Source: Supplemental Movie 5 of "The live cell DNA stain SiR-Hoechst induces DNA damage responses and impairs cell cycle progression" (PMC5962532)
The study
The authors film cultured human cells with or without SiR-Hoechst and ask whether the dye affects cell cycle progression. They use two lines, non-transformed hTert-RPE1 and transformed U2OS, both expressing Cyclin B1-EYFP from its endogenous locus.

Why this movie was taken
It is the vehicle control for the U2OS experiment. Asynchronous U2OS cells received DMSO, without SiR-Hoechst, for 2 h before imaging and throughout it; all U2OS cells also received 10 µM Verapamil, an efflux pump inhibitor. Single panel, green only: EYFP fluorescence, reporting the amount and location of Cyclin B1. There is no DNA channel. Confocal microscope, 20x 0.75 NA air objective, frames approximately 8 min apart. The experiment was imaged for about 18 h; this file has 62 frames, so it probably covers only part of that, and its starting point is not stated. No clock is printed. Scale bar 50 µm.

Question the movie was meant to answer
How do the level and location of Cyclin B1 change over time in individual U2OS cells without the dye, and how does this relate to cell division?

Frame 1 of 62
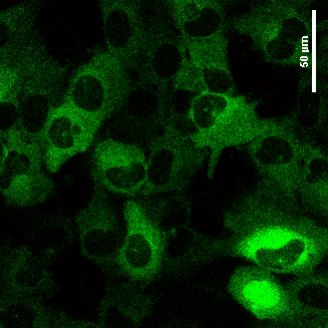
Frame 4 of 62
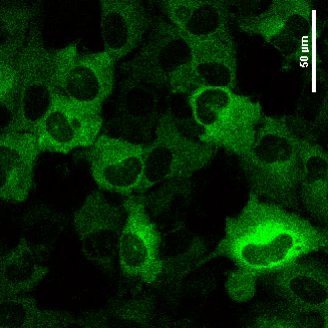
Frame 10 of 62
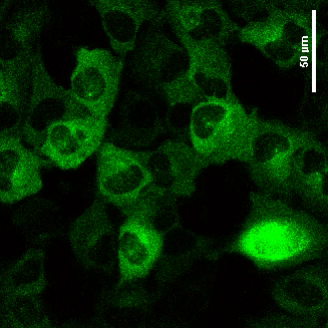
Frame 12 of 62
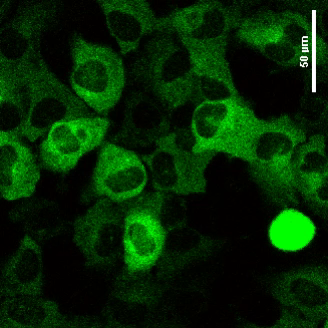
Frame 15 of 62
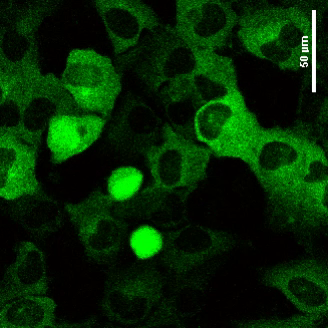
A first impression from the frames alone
Mitoses look too fast and too frequent for the stated 8 min interval; the file may be sampled more coarsely. Seen: several cells go from a filled nucleus to almost no Cyclin B1 in about three or four frames. The upper-left cell is still not fully round one frame before two faint bodies replace it. About 22 entries occur in a field with only a few tens of visible cells. Established: U2OS cells usually take most of an hour or so from prophase to anaphase and divide roughly once a day. Inference: at 8 min per frame, both the 24-32 min passage and the share of cells dividing in 8 h are surprising. If the 62 frames instead span the whole ~18 h experiment, the interval would be about 18 min. Both oddities would then largely disappear. The alternatives are truly short mitoses or a field rich in G2 cells. Every duration in the notes depends on this.

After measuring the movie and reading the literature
The movie's stated eight-minute frame interval holds up
In 18 complete divisions the span from cyclin entering the nucleus to its destruction takes 3 to 5 frames, about half an hour at the stated 8 minutes per frame, which is what the paper itself plots for these cells, so the movie very probably covers about 8 hours rather than a thinned-out 18.

A dividing cell carries its own clock. Cyclin B1 enters the nucleus in late prophase and is destroyed as the cell commits to anaphase, so the frames between the two test a movie's stated interval. The file has no clock or metadata, so this indirect test is the only one available.

The first reader's counts are right. In 18 of 18 complete divisions the passage takes 3-5 frames, mean 4.0. The upper-left cell is still angular one frame before its signal vanishes. In all 23 mitoses are seen. No frames are repeated or obviously spliced.

The inference from them is not supported. 'Most of an hour' runs from early prophase; import to loss is shorter, and the paper measured exactly that span. Its U2OS DMSO means are about 33-37 min by my reading of Fig 2e, mostly below 50. Four frames at about 8 min give 31-32 min. At 18 min they would give about 70, and even the fastest cell would take 54.

Two further clocks agree. Fig 1b's U2OS cell goes from bright nucleus to anaphase in 24 min. In Movie 6, which shows DNA, 11 complete mitoses take 3-6 frames; 3 follow the figure step for step and 8 run longer, within the paper's range. Second, the paper's entry curve reaches about 33% at 8 h and 82% at 18 h. For about 55 cells, borrowed from Movie 6, that means 18 or 45 entries; 23 were seen. Movie 6 gives 14, against 12 or 25.

Some measurements fit less well. The mean duration is slightly short, as if frames were 8.3-9.9 min apart. Entries run above the 8 h expectation, clearly so if the field holds only 45 cells (P = 0.03), and only 2 of 23 fall in the last 17 frames. With 45 cells Movie 6's count alone would not exclude 18 h (P = 0.10). The entry clock is thus weaker than the duration clock, which needs no cell count.

Likely reasons for the surplus, none tested, are a crop chosen for its divisions (200 of 645 um), cells crossing its edge, and G2-rich cells at the start. Cells that have just divided are nearly invisible in this channel, so the eye undercounts the field.

The claim covers this file and the U2OS Movie 6; RPE1 movies were not scored. An interval of 9 min cannot be excluded; 16-18 min is strongly disfavoured. There is no new biology here.

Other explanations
(a) Thinned to about 18 min per frame over 18 h, the first reader's idea (about 1%): predicts 67-72 min mitoses and about 45 entries. Contradicted by Figs 2e, 2b and 1b. Separated anaphase plates, which are brief, are also caught in all 11 complete Movie 6 mitoses, which 18 min sampling would often miss (inference).
(b) Every second frame, about 16 min (about 1%): predicts 60-64 min mitoses and about 41 entries for 55 cells; P of 23 or fewer is 0.002, but 0.04 for 45 cells, and Movie 6 alone gives 0.04 and 0.18. Movie 3's 93 frames would last about 25 h, longer than the experiment; that speaks for Movie 3, and for Movie 5 only if both were exported alike.
(c) Interval nearer 9-10 min (about 4%): fits Fig 2e's mean slightly better. Fig 1a's irregular time stamps share a 7.69 min step, but that is an RPE1 cell.
(d) Abnormally short mitoses (about 1%): the durations lie inside the paper's distribution; chromosomes are not visible in Movie 5, but Movie 6 shows aligned plates before anaphase.
(e) G2-rich crop or start: not exclusive with the main explanation; about 60% likely to add to the entry surplus, untested.

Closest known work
PMC5962532 (source, opened): same cells, same definition, same duration and entry rate; it answers the question. PMC5077699 (opened at passages): mitosis short and nearly constant; in MCF10A cells about 49 min at 37 C from envelope breakdown to re-formation, also estimated by Cyclin B1 import to degradation. Different line and a later endpoint. Nothing is left as new except that this file's interval has been checked against the paper's own plots. PMC3594322 and PMC13434721 were seen only in a search listing and not opened.

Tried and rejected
Matching the Fig 1b cell to Movie 6: several cells show the sequence, none matched with confidence. Matching the Fig 1a non-mitotic RPE1 cell to Movies 2 and 3 as a direct clock: the best Movie 3 candidate lost its signal too early; Movie 4 was opened but not searched. Search for spliced or repeated frames: none found. Literature search for independent U2OS envelope-breakdown-to-anaphase times: nothing usable. Correction on review: an earlier draft said Movie 6 mitoses move one figure step per frame; tracking shows this for 3 of 11 only.

